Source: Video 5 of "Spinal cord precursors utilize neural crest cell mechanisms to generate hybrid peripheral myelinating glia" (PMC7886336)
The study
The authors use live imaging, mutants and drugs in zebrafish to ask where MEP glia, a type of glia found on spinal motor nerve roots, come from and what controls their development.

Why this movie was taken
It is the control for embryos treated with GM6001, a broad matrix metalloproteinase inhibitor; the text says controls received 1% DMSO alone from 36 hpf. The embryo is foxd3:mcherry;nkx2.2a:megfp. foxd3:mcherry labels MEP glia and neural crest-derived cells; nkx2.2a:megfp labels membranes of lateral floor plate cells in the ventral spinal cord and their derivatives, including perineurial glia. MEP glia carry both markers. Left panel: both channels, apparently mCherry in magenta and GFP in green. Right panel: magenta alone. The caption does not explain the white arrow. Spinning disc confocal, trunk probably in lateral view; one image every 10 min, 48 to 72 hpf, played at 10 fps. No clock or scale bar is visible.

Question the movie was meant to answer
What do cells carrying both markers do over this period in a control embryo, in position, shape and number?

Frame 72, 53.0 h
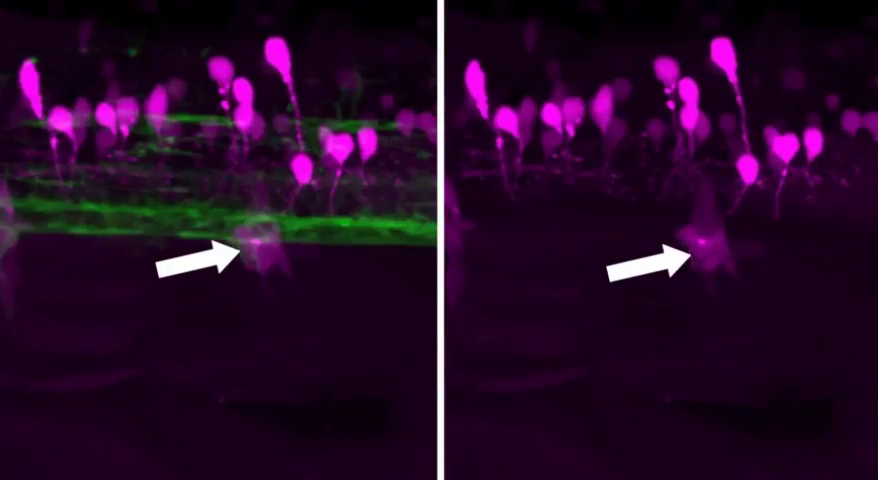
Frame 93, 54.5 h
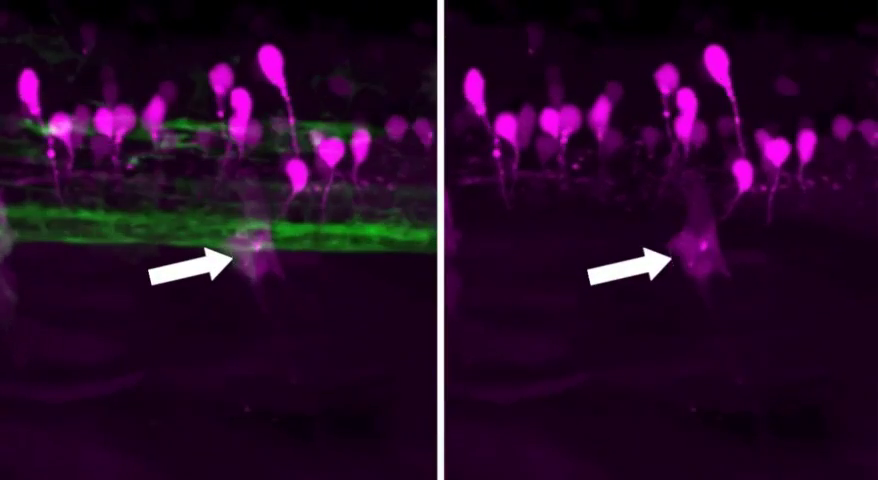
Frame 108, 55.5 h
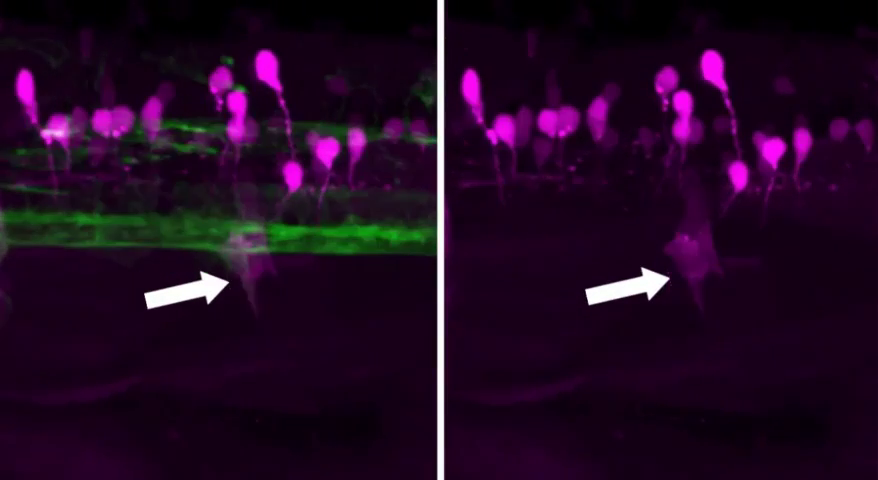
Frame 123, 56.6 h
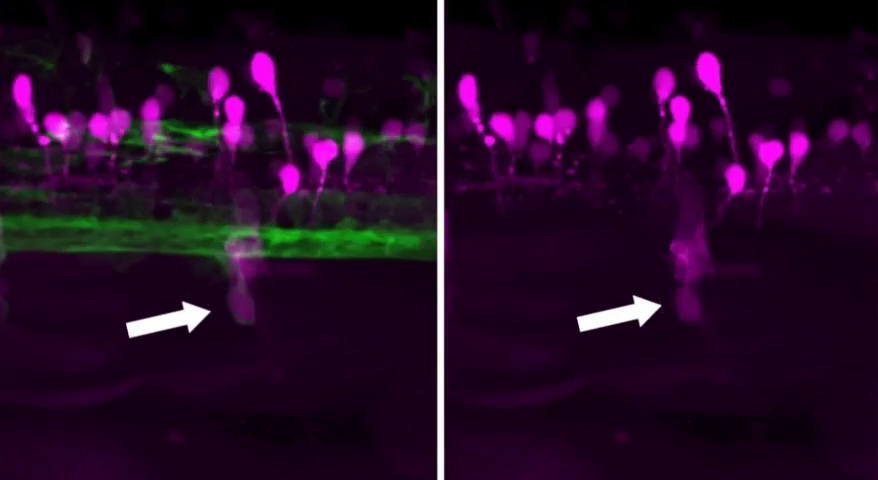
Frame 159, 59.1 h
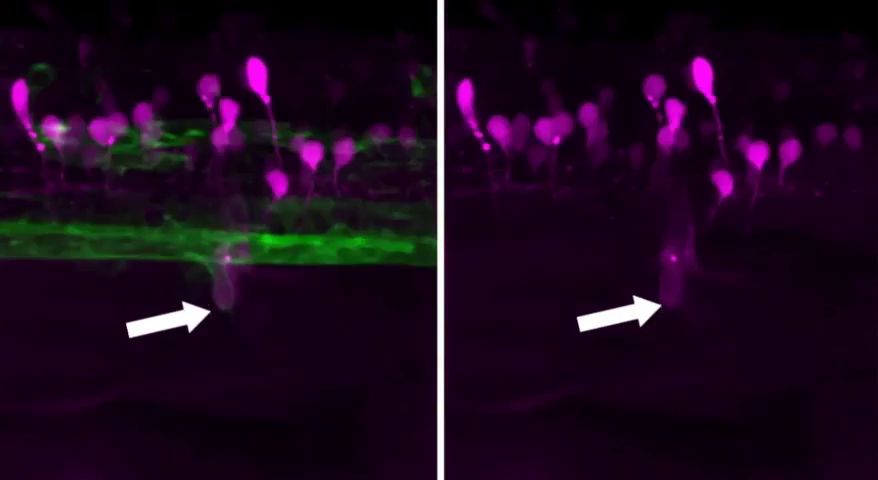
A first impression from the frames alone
A double-marked glial body moves onto the root along the track of a process it had withdrawn hours earlier. Seen: the long nkx2.2a-positive process shortens at 48.3-49.0 h and leaves a faint mCherry thread. From about 54.9 h double-marked membrane regrows along that path. By 56.6 h it has become a spindle and then an oval body outside the cord, joined to it by a narrow neck, while the side lobe at the border shrinks. Inference: the cell scouts, withdraws, then follows a second process by moving its bulk (probably its nucleus) along a retained axon or thin tether. The roughly 6 h pause could mean it waits for permission at the border, such as local matrix opening or an axonal cue. Established: MEP glia are known to leave the cord at about this age. The withdraw-wait-return sequence is the less expected part.

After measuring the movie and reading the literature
Glial process withdraws before a body leaves cord
In one untreated zebrafish embryo a double-marked glial process reached out of the spinal cord along a nerve root and pulled back, and about five to seven hours later a rounded cell body appeared outside on almost the same line.

The decisive tests are missing: this movie has no nuclear marker, single-cell label, z-stack or axon label, and the full sequence is seen at one root in one embryo.

At 48 h a thin process carrying both markers runs down the root. Its GFP tip lies 74-75 pixels below the cord edge and falls to 40 in about five images, then to about 30. The tip recedes while the shaft remains and cord sharpness is mostly flat, so loss of focus is unlikely. The process regrows briefly at least twice. At frames 110-116 membrane runs back down to 80 pixels, and a body with a GFP outline and dim centre appears outside, joined by a neck. Old and new paths have the same slope and agree within 5-7 pixels after drift. The gap between withdrawal and body is 32 image intervals, 5.3 h at the stated 10 min or 6.7 h on the stated age range.

A control run for this version cuts both ways. Root mCherry rises 8.3-fold and the border lobe falls to 0.59, while neurons and DRG are steady, so the change is real. But the lobe loses only about 15% of what the root gains, its GFP hardly falls, its ratio depends on box placement, and the frame where it first drops is dimmed everywhere. The lobe is therefore not shown to be the body's source; the rest may come from inside the cord or enter the imaged volume.

The faint mCherry thread lacks GFP and ran beyond the tip from the start, so it is probably a crest-derived neighbour. The bright magenta body beside the arrow is probably the DRG, as marked in Figures 1 and 4.

Video 7 labels nuclei. A process goes out, shortens from about 150-169 to 130 pixels, and the nucleus waits 22 intervals at the border before crossing in 6. This supports process first, nucleus later, but not full withdrawal. The other four movies do not show or cannot test it.

The best account is a two-step exit by one cell. That it is one cell is inferred: perineurial glia leave first at 19% of nerves, although strong mCherry in the process argues against one. Why the cell pauses is untested.

The paper reports exit and division; I found no account of withdrawal and return. Smith and colleagues described pinching exit, and process sampling with retraction by OPCs. This is a modest new case of known behaviour.

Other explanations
1. A different cell made the first process (about 20%). For: Figure 1-supplement 1 shows foxd3-negative perineurial glia outside at 50 hpf while a MEP cell is still inside, and perineurial glia exit first at 19.13% of 52 nerves; crest mCherry overlaps here. Against a perineurial cell or OPC: mCherry is 57.6 at the process and about 9-12 after it withdraws; OPC processes are about 9 um and typically out no more than 10 min. A second MEP cell is not excluded, though the paper finds one progenitor in most segments.

2. Focus, bleaching or volume effects (about 7%). Against: tip-first recession with flat sharpness; neurons and DRG unchanged across exit. For: sharpness dip at frame 17, dim frame 110, total mCherry below the cord up 1.42x.

3. Nucleus already outside at 48 h, later only a shape change (about 8%). For: part of the lobe lies below the cord edge. Against: the new body with dim centre; the similar wedge holding a labelled nucleus in Video 7. No nuclear marker decides it.

4. Waiting for permission. Untested. The GM6001 block is compatible, but so is ordinary saltatory migration.

5. Thread as retained tether. Disfavoured: it lacks GFP and ran beyond the tip from the start; a crest-derived strand is likelier. The neck is a real GFP-positive link.

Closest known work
PMC4181976 (Smith 2014; opened in passages) is nearest. Same: CNS cells migrate to the exit point and change shape to pinch through; OPC processes extend through it and retract. Differs: the retracting cells are OPCs whose somata stay inside, over about 10 min. Left as new: withdrawal by a double-marked process at a root where a body later exits, in one root.

PMC7886336 (source; opened in passages): same movie; exit and division reported, withdrawal and return not found.

PMC6190867 and PMC10562931 (reviews; opened in passages): MEP exit and OPC sampling; this sequence not found.

PMC7490296, PMC11790904 (abstracts only): neurons extend a leading process, then translocate the soma. Same scheme, other cells.

PMC2657597 (Kucenas 2008, perineurial glia): not in the open collection, so an earlier description there is not excluded.

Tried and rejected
A tip measure needing unbroken signal failed after frame 98 because the arrow cut the root; replaced by connected components. A fixed wedge box showed no lasting mCherry loss at exit; a DRG-anchored box did. My first reading of that as reciprocal movement of cell mass was weakened by the control in a check: the lobe loses about 15% of what the root gains, and frame 110 is dimmed everywhere. GFP left extent is unreliable and unused. The Video 7 automatic tip under-reads frames 113-122, so the sheets in checks were used there. A splice at frame 108 was considered because the text mentions 45-55 and 55-72 hpf sessions; correlation across it is 0.98, so none is shown, but missing time is possible.

